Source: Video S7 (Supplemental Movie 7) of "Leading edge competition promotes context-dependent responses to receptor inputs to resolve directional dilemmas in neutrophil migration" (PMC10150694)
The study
The authors let HL60 cells, differentiated into a neutrophil-like state, migrate along an fMLF gradient in narrow microfluidic channels (6 µm wide, 3 µm high) that split symmetrically around oval obstacles, and use light to activate a receptor locally while imaging signalling.

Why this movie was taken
It is an example of the "continuous reversal" assay. The cell expresses parapinopsin, a light-activated Gi-coupled receptor, and a red/far-red FRET sensor for Cdc42 activity. It first migrates without stimulation; once a large retraction of one of its two fronts is detected, that side is given repeated 407 nm pulses, about every 3 s. Magenta circles mark stimulation. Left: raw sensor fluorescence (grayscale). Right: Cdc42 activity as FRET ratio, colour scale 0.96 (blue, low) to 1.27 (yellow, high). One image every 3 s; printed clock 0 to 633 s. Scale bar 25 µm.

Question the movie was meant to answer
How do the stimulated side, the rest of the cell and the Cdc42 signal behave before, during and after local receptor activation?

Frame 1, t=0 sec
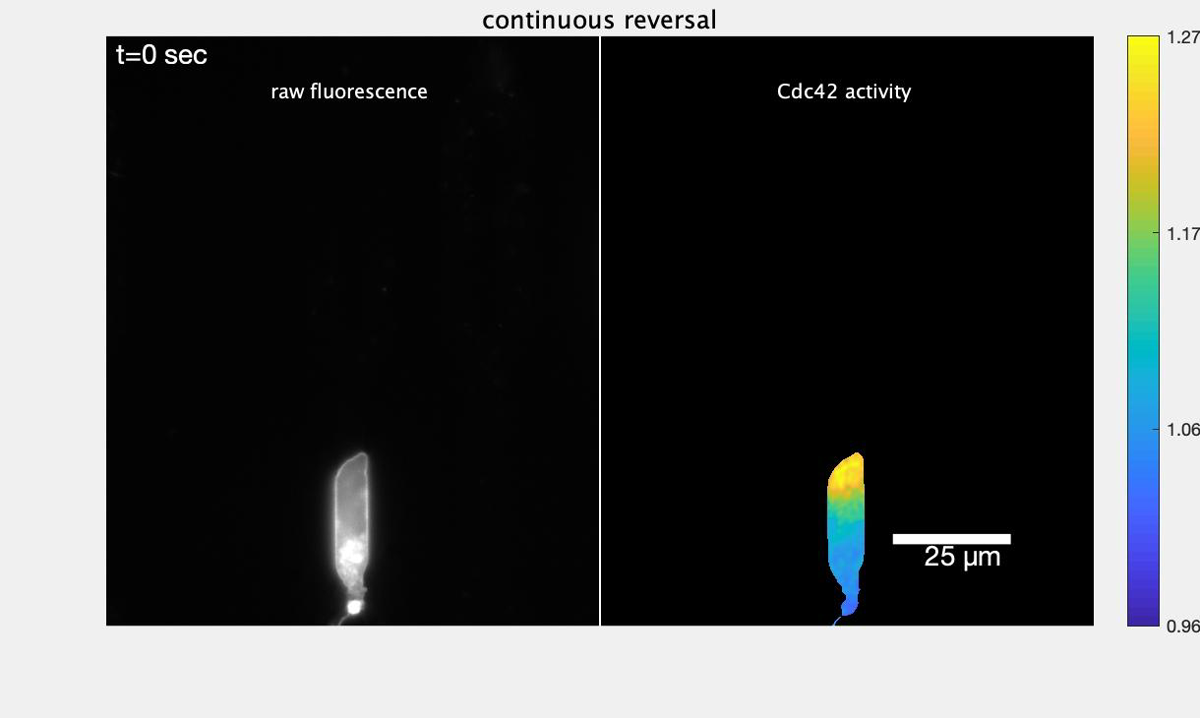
This neutrophil-like HL60 cell is polarized as a single unit, with a protrusive front and a contractile rear, and fills a channel too narrow to let it spread sideways. In neutrophils, fMLF binds a Gi-coupled receptor, and the released Gβγ, PI3K products and GEFs activate Cdc42 and Rac, which drive actin assembly at the front. RhoA and myosin II squeeze the rear, and the two programs inhibit each other, partly through membrane tension.

The cell is in that state now. Cdc42 activity is near the top of the scale in the leading 8 µm or so and falls smoothly to about 1.05 in the body and tail. The rear narrows into a knob-like uropod trailing a thin fibre, probably a retraction fibre still stuck to the channel. The raw sensor signal outlines the cell edge and is brightest toward the rear, probably from internal or folded membrane. The ratio is low there, so the front signal is not simply more sensor.

No stimulation mark is present, so this polarity is the cell's own. At an obstacle the front should split in two and compete. Parapinopsin, which feeds into the same Gi pathway, will then test whether a retracting, losing front can be made to protrude again, and what that does to its rival.

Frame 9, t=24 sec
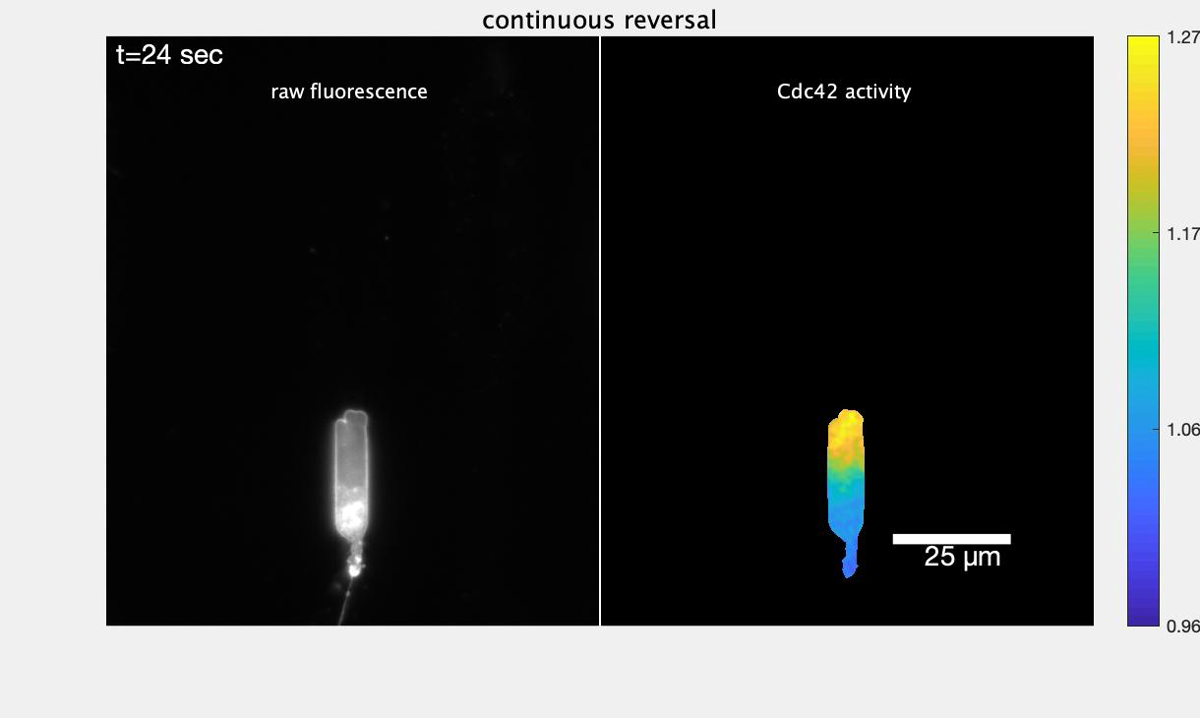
The cell is crawling up its channel under its own polarity, with no stimulation mark yet. Over 24 s the front gains about 9 µm and the cell body and rear nearly 8 µm, roughly 20 µm/min, so rear retraction nearly keeps pace with protrusion.

The front advances in bursts that shift across the channel. It is briefly two-lobed at 3 s, then one side pushes out a narrow, rounded bud by 12–15 s. The tip then almost stalls while the bud widens and the lagging shoulder catches up, squaring off the front by 24 s. Cdc42 activity is high in both bud and shoulder, so the whole leading zone is permissive and local actin assembly or membrane detachment probably decides which patch moves. The smooth bud could be bleb-like; without an actin marker this cannot be settled.

The Cdc42 gradient travels with the cell, while the rear stays low. The uropod draws out a longer fibre, supporting the earlier idea of a stuck retraction fibre.

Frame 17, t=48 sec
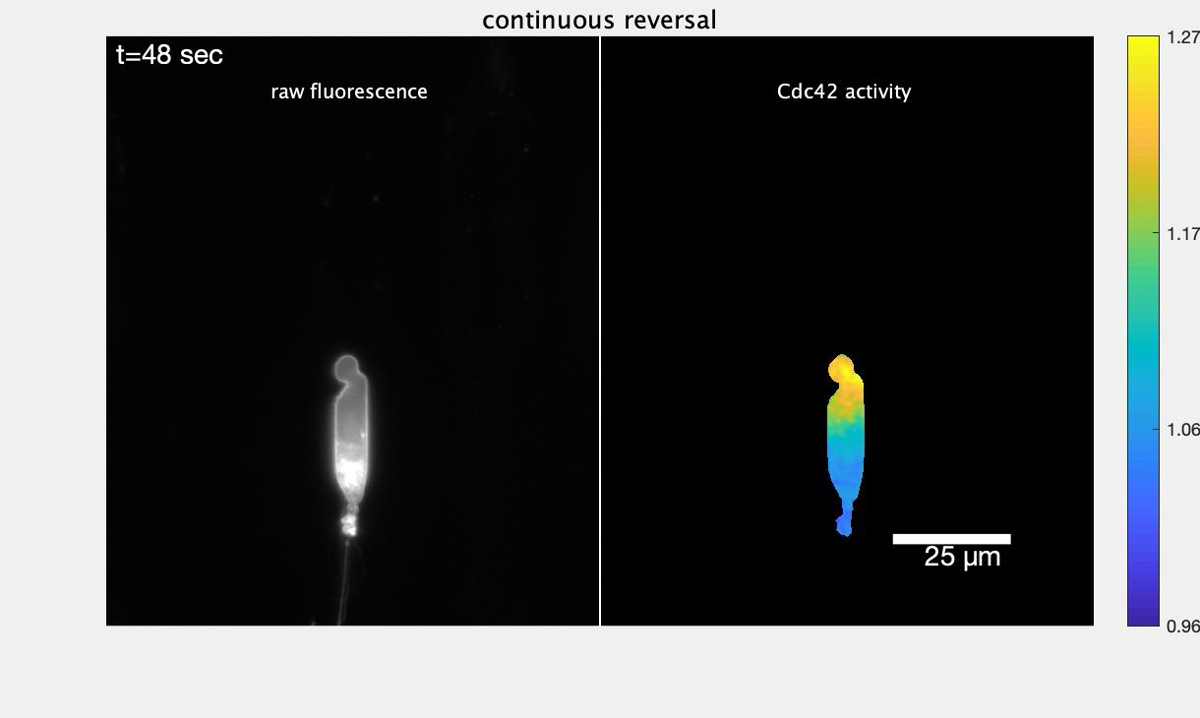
The cell keeps migrating unstimulated, but its leading edge now outruns its rear: over 24 s the tip gains about 12 µm and the uropod about 9 µm, so the cell lengthens by nearly 3 µm.

The front keeps switching sites. A narrow central bud at 33 s is absorbed as the front widens, a tapered tip leads along one wall by 39 s, and from 45 s growth swings to the opposite side. By 48 s it forms a smooth, 5 µm bulb on a narrower neck, with an indentation behind it. That shape strengthens the bleb-like reading, with cytoplasm probably pushed out by pressure where membrane is weakly held. Actin growth curling into free space remains possible. The channel walls are not visible, but there is still one front, not two.

Bulb, neck and shoulder all keep high Cdc42 activity, including places that are not advancing, so Cdc42 here seems to mark the front domain rather than pick the protruding spot. The rear stays low and still pulls out its fibre.

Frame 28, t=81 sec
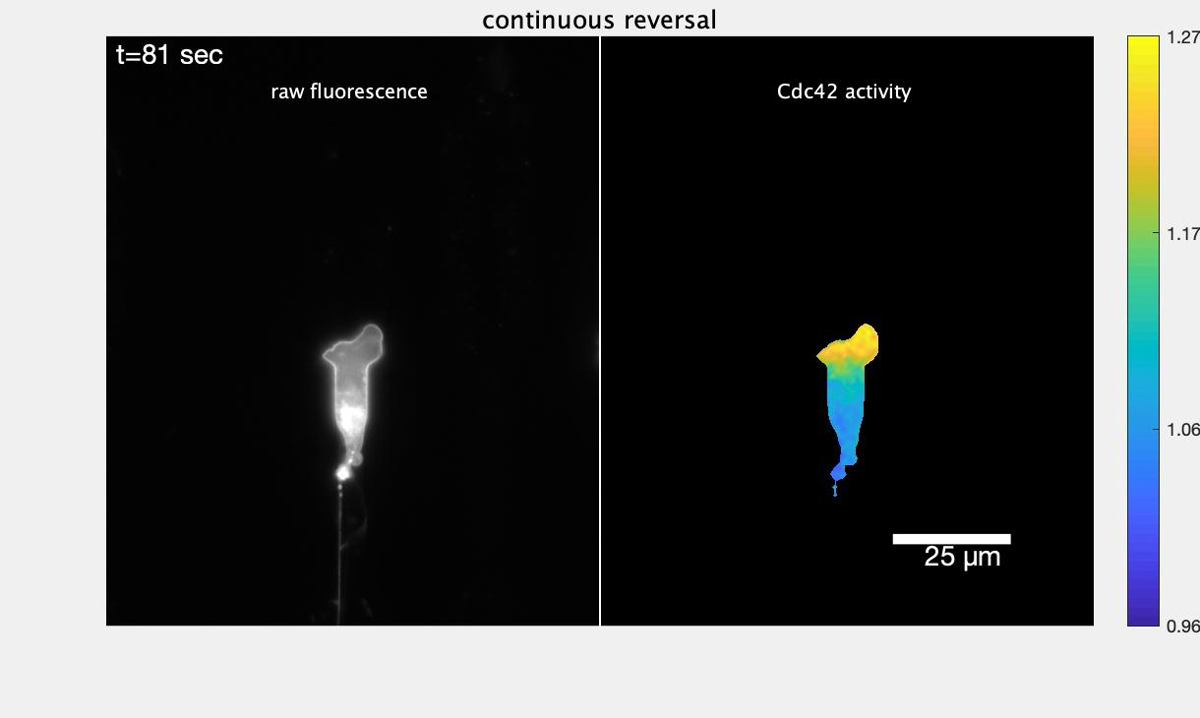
The cell has reached the fork, and its single front is becoming two. The bulb first widens until it nearly fills the channel at 60 s, still set off from the body by an inward fold, while its tip barely advances. A rounded lobe then pushes past the line of one wall at 66–69 s, and by 75 s a second lobe emerges on the other side. At 81 s the front spans about 12–13 µm, against a 7–8 µm body, with the first arm longer and blunt and the second short and pointed.

The cell has probably met the obstacle, which turns forward growth sideways. The rear keeps its pace, gaining about 11 µm in 33 s against 6–7 µm at the tip, so the cell shortens by 4–5 µm.

Both arms inherit high Cdc42 activity, slightly higher in the longer arm, while the body and uropod stay low. Competition may be starting, but neither arm has retracted and no stimulation is marked.

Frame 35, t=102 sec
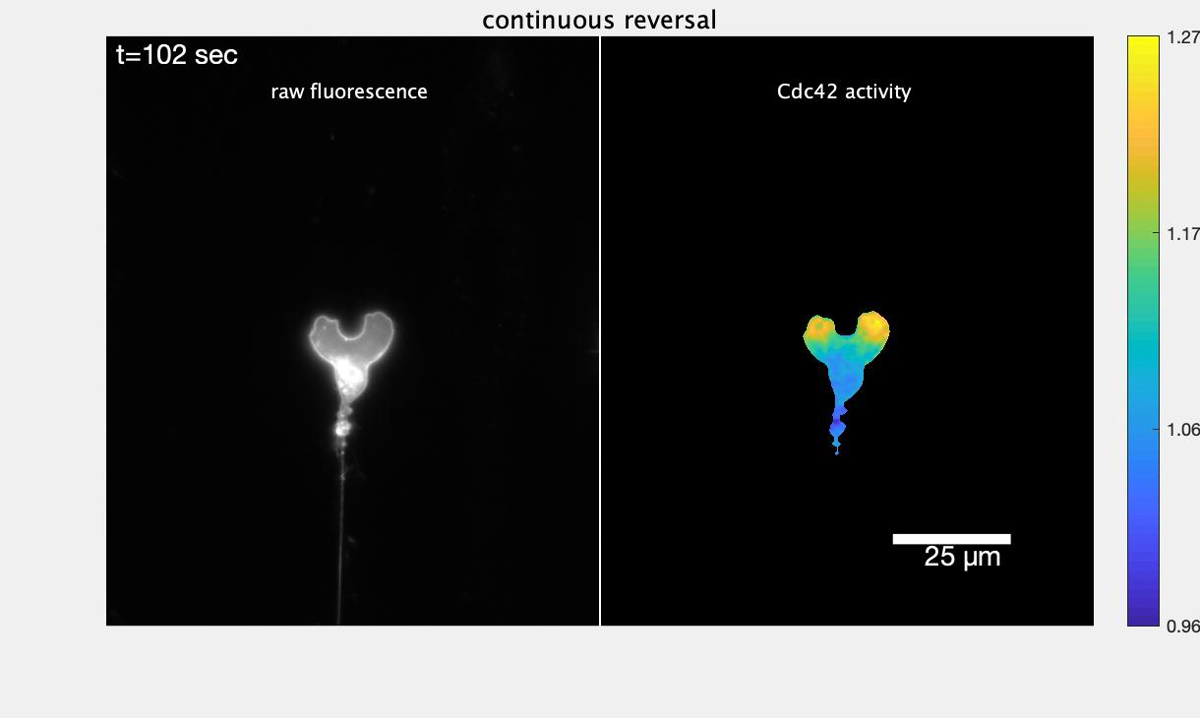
The cell is now wrapping around the obstacle with two nearly matched fronts. The lagging arm has caught up: its pointed tip spreads sideways, then from about 96 s rounds and turns forward, as the other arm does. By 102 s the front spans about 18 µm, with a smooth notch about 5 µm deep that probably outlines the obstacle's blunt end, supporting contact with it.

Cdc42 activity, continuous across the front at 81 s, has separated into two peaks. It stays high in both tips, slightly higher in the original leader, but falls to about 1.1 at the notch. Activity is thus lost where the obstacle blocks advance and kept where the membrane can move, perhaps because local feedback keeps it at growing edges.

The uropod advances about 9 µm while the leader's tip gains only 2–3 µm and the lagging arm about 5 µm, so the body shortens and becomes beaded at the rear. Contraction there probably drives cytoplasm into both arms. Both are still growing, so there is no loser yet, and no stimulation is marked.

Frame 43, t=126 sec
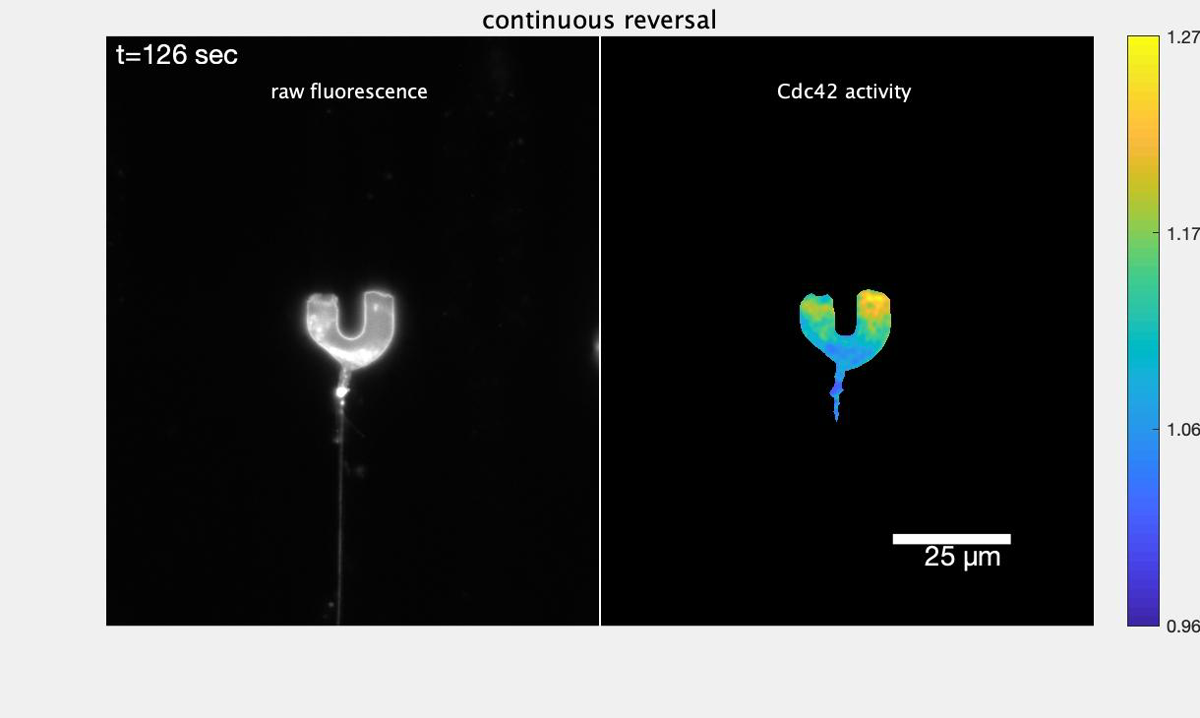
The cell's two fronts are no longer equal in Cdc42 activity, although they still advance together. Each tip gains nearly 5 µm in 24 s along its own branch, while the floor of the notch stays in place and the notch deepens to about 9–10 µm, firmly supporting an obstacle there. The uropod comes up by about 7 µm and the body shortens into the base of a U, so its contents are being redistributed into the arms.

The original leader keeps a high Cdc42 peak, about 1.2. In its rival, a low-ratio cap appears at the very tip by 111 s, first ahead of a still-active band; that band then weakens to roughly 1.13–1.17 by 126 s. The cap could be a bleb-like bulge moving ahead of the signalling zone, or the edge losing activation first.

Because this arm keeps extending, its signal drops before any retraction. Competition for shared activators, or rising tension, may be favouring the leader, but the outcome is undecided and no stimulation is marked.

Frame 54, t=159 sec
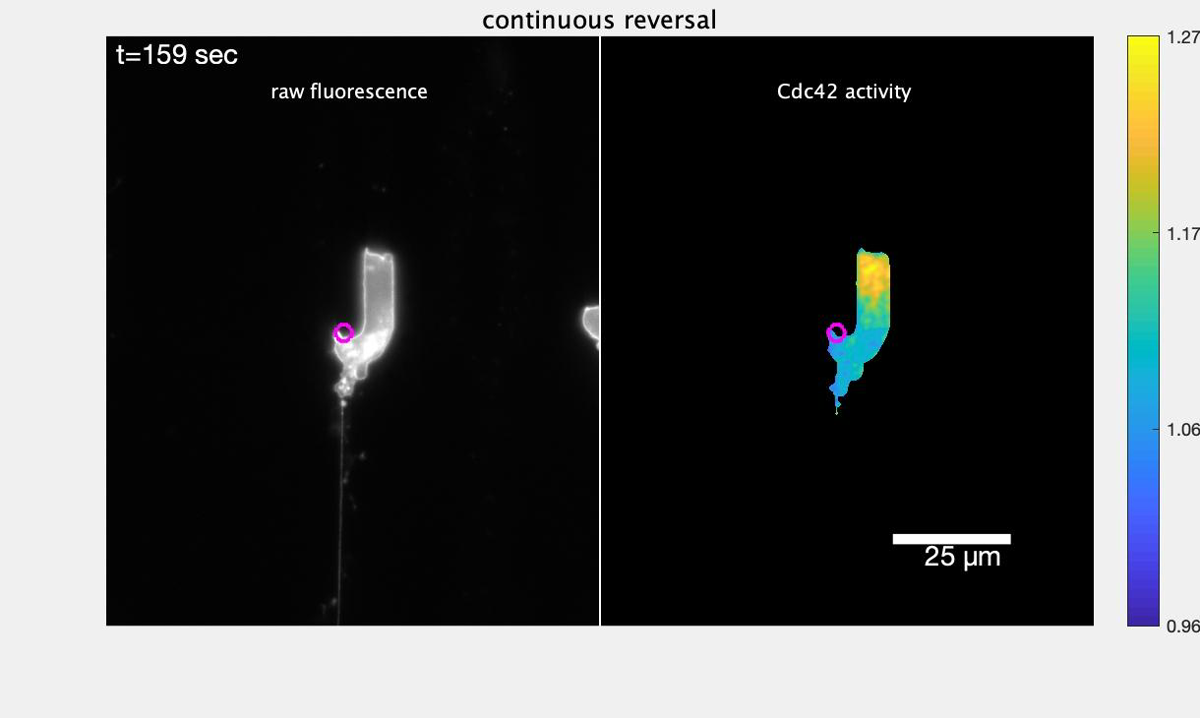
The cell has chosen a winner, and local Gi activation has not yet reversed that choice. The losing arm stalls by 132 s while its Cdc42 activity keeps fading, then starts to retract, so the signal drop seen at 126 s did precede retraction. Stimulation marks begin at 141 s and follow its tip, yet over the next 18 s the tip pulls back about 8 µm and its ratio falls from about 1.13 to 1.09, approaching the rear's. Receptor activation may be failing against RhoA–myosin contraction, which has probably claimed this arm: in HL60 cells in straight channels, RhoA/ROCK/myosin II keeps receptor input at a strong rear from reaching Cdc42 (PMC8595366). Myosin is not imaged here.

The rival gains nearly 9 µm overall, and its high-Cdc42 zone lengthens from a cap to roughly 10 µm. It advances fastest until about 150 s, then slows; bursty motion could explain this as well as stimulation across the cell. The uropod barely moves while the rear thickens and bulges, so the losing arm's contents are probably draining into the base and the winning arm.

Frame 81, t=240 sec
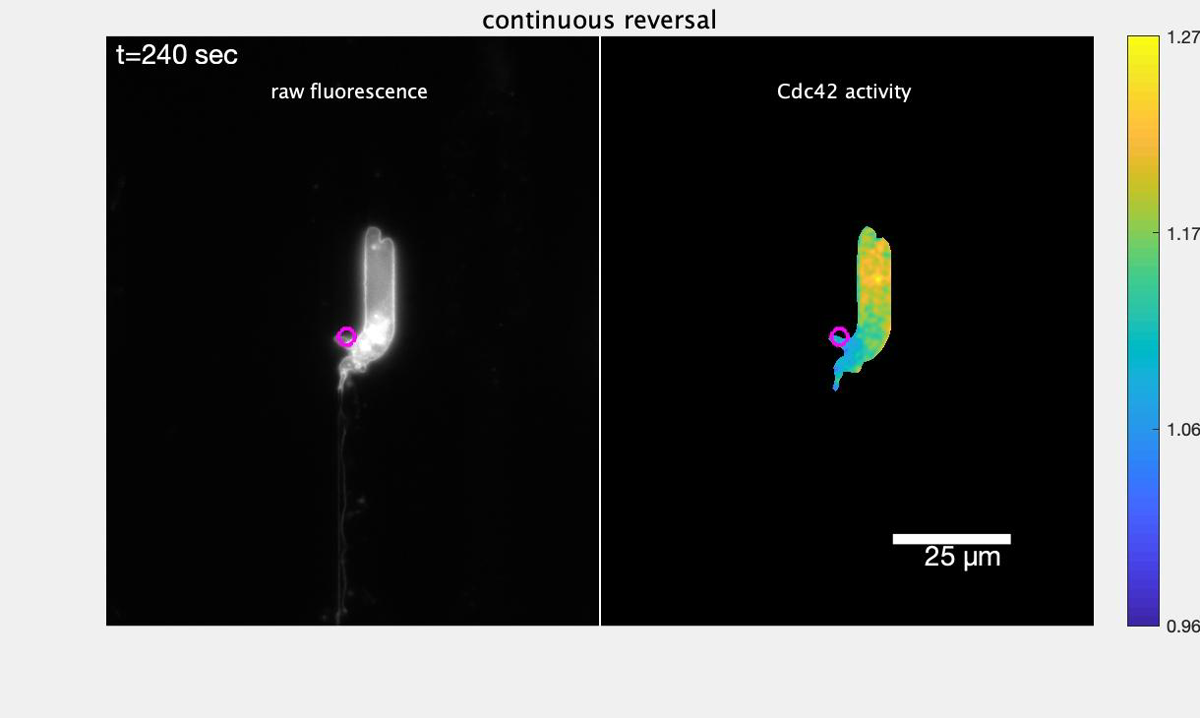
The cell is now nearly stalled: the winning arm still dominates, but it no longer carries the cell away. Over 81 s its tip gains only about 5 µm, against roughly 20 µm/min before the fork, mostly in small one-sided lobes, and it does not advance in the last 12 s. The losing arm shrinks to a stub at the bend, still stimulated and still the cell's low end: its Cdc42 ratio bottoms near 1.06 at 177 s, then wavers between about 1.07 and 1.11. At 240 s it bears a tiny point into its old branch, too small to call a protrusion.

Cdc42 activity is spreading backward as well as persisting in the arm. The shaft holds about 1.2 while the bend rises from 1.10 to 1.15 and the cell's mean ratio from 1.14 to about 1.17, so activity is being added overall, not just moved. From 234 s the very tip slips from about 1.2 to 1.17, flattening the gradient further. Gi signalling leaking from the stub into the whole cell would fit a general rise better than competition for a fixed pool of activators, but loss of rear inhibition in a cell snagged around the obstacle would also fit.

The rear fibre, straight before, turns wavy and double, so the tail is pulling on it less.

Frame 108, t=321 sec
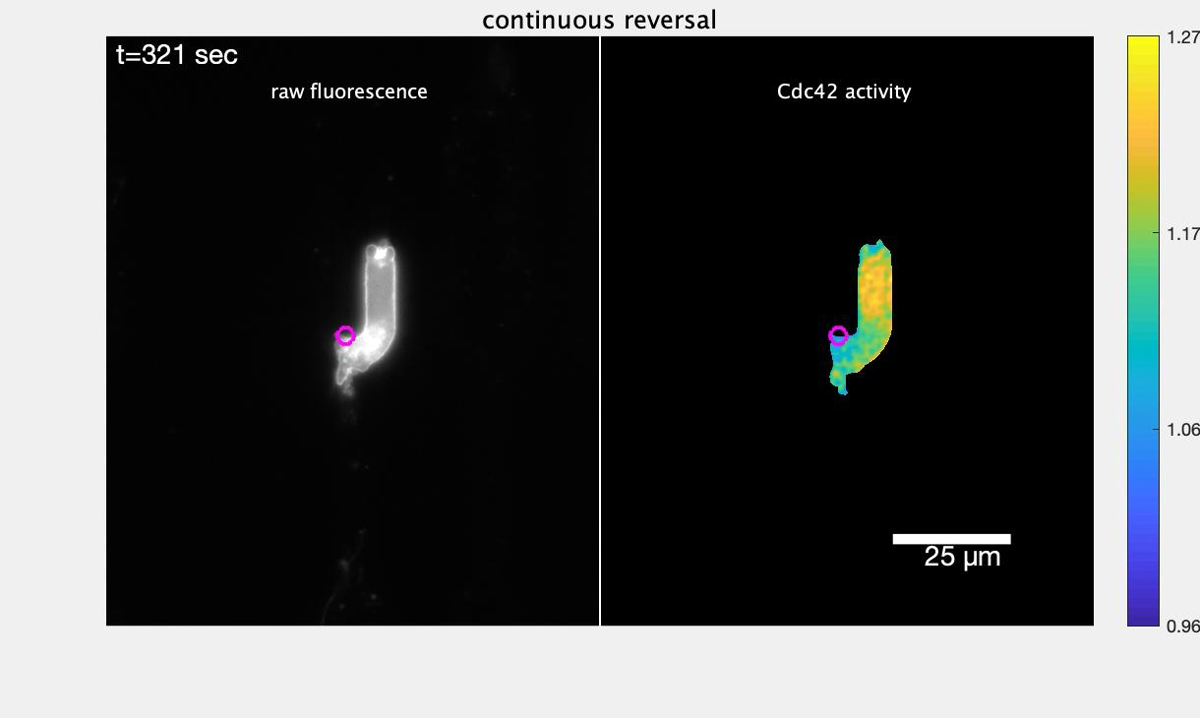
The cell's winning arm is starting to fail as a front, although the stimulated side has not yet taken over. The dip in Cdc42 activity at its tip at 240 s recovers only partly, to about 1.18 by 249–258 s, and the tip then falls further. By 282 s it has thinned into a hooked process near 1.14, which then shrinks away, leaving a blunt end drawn back about 3 µm. At 321 s this end carries a bright membrane knot and a cap near 1.13, while the shaft behind stays around 1.2. The losing arm showed a similar low cap before it retracted, so the winner may be acquiring contractile, rear-like character at its end.

The other end of the cell is becoming less rear-like. Cdc42 activity in the stimulated stub creeps up from about 1.10 to 1.11–1.12, but the old tail rises as much, to about 1.13, and the bend to 1.16, so the change is not confined to the stimulated spot. The stub puts out only a fine spike at 306 s, gone by 321 s. The tail's fibre breaks up, so the rear is probably no longer tethered. Polarity is weakening from both ends; in straight channels, weakly polarized HL60 cells are the ones that light can reverse (PMC8595366). General loss of motility remains possible.

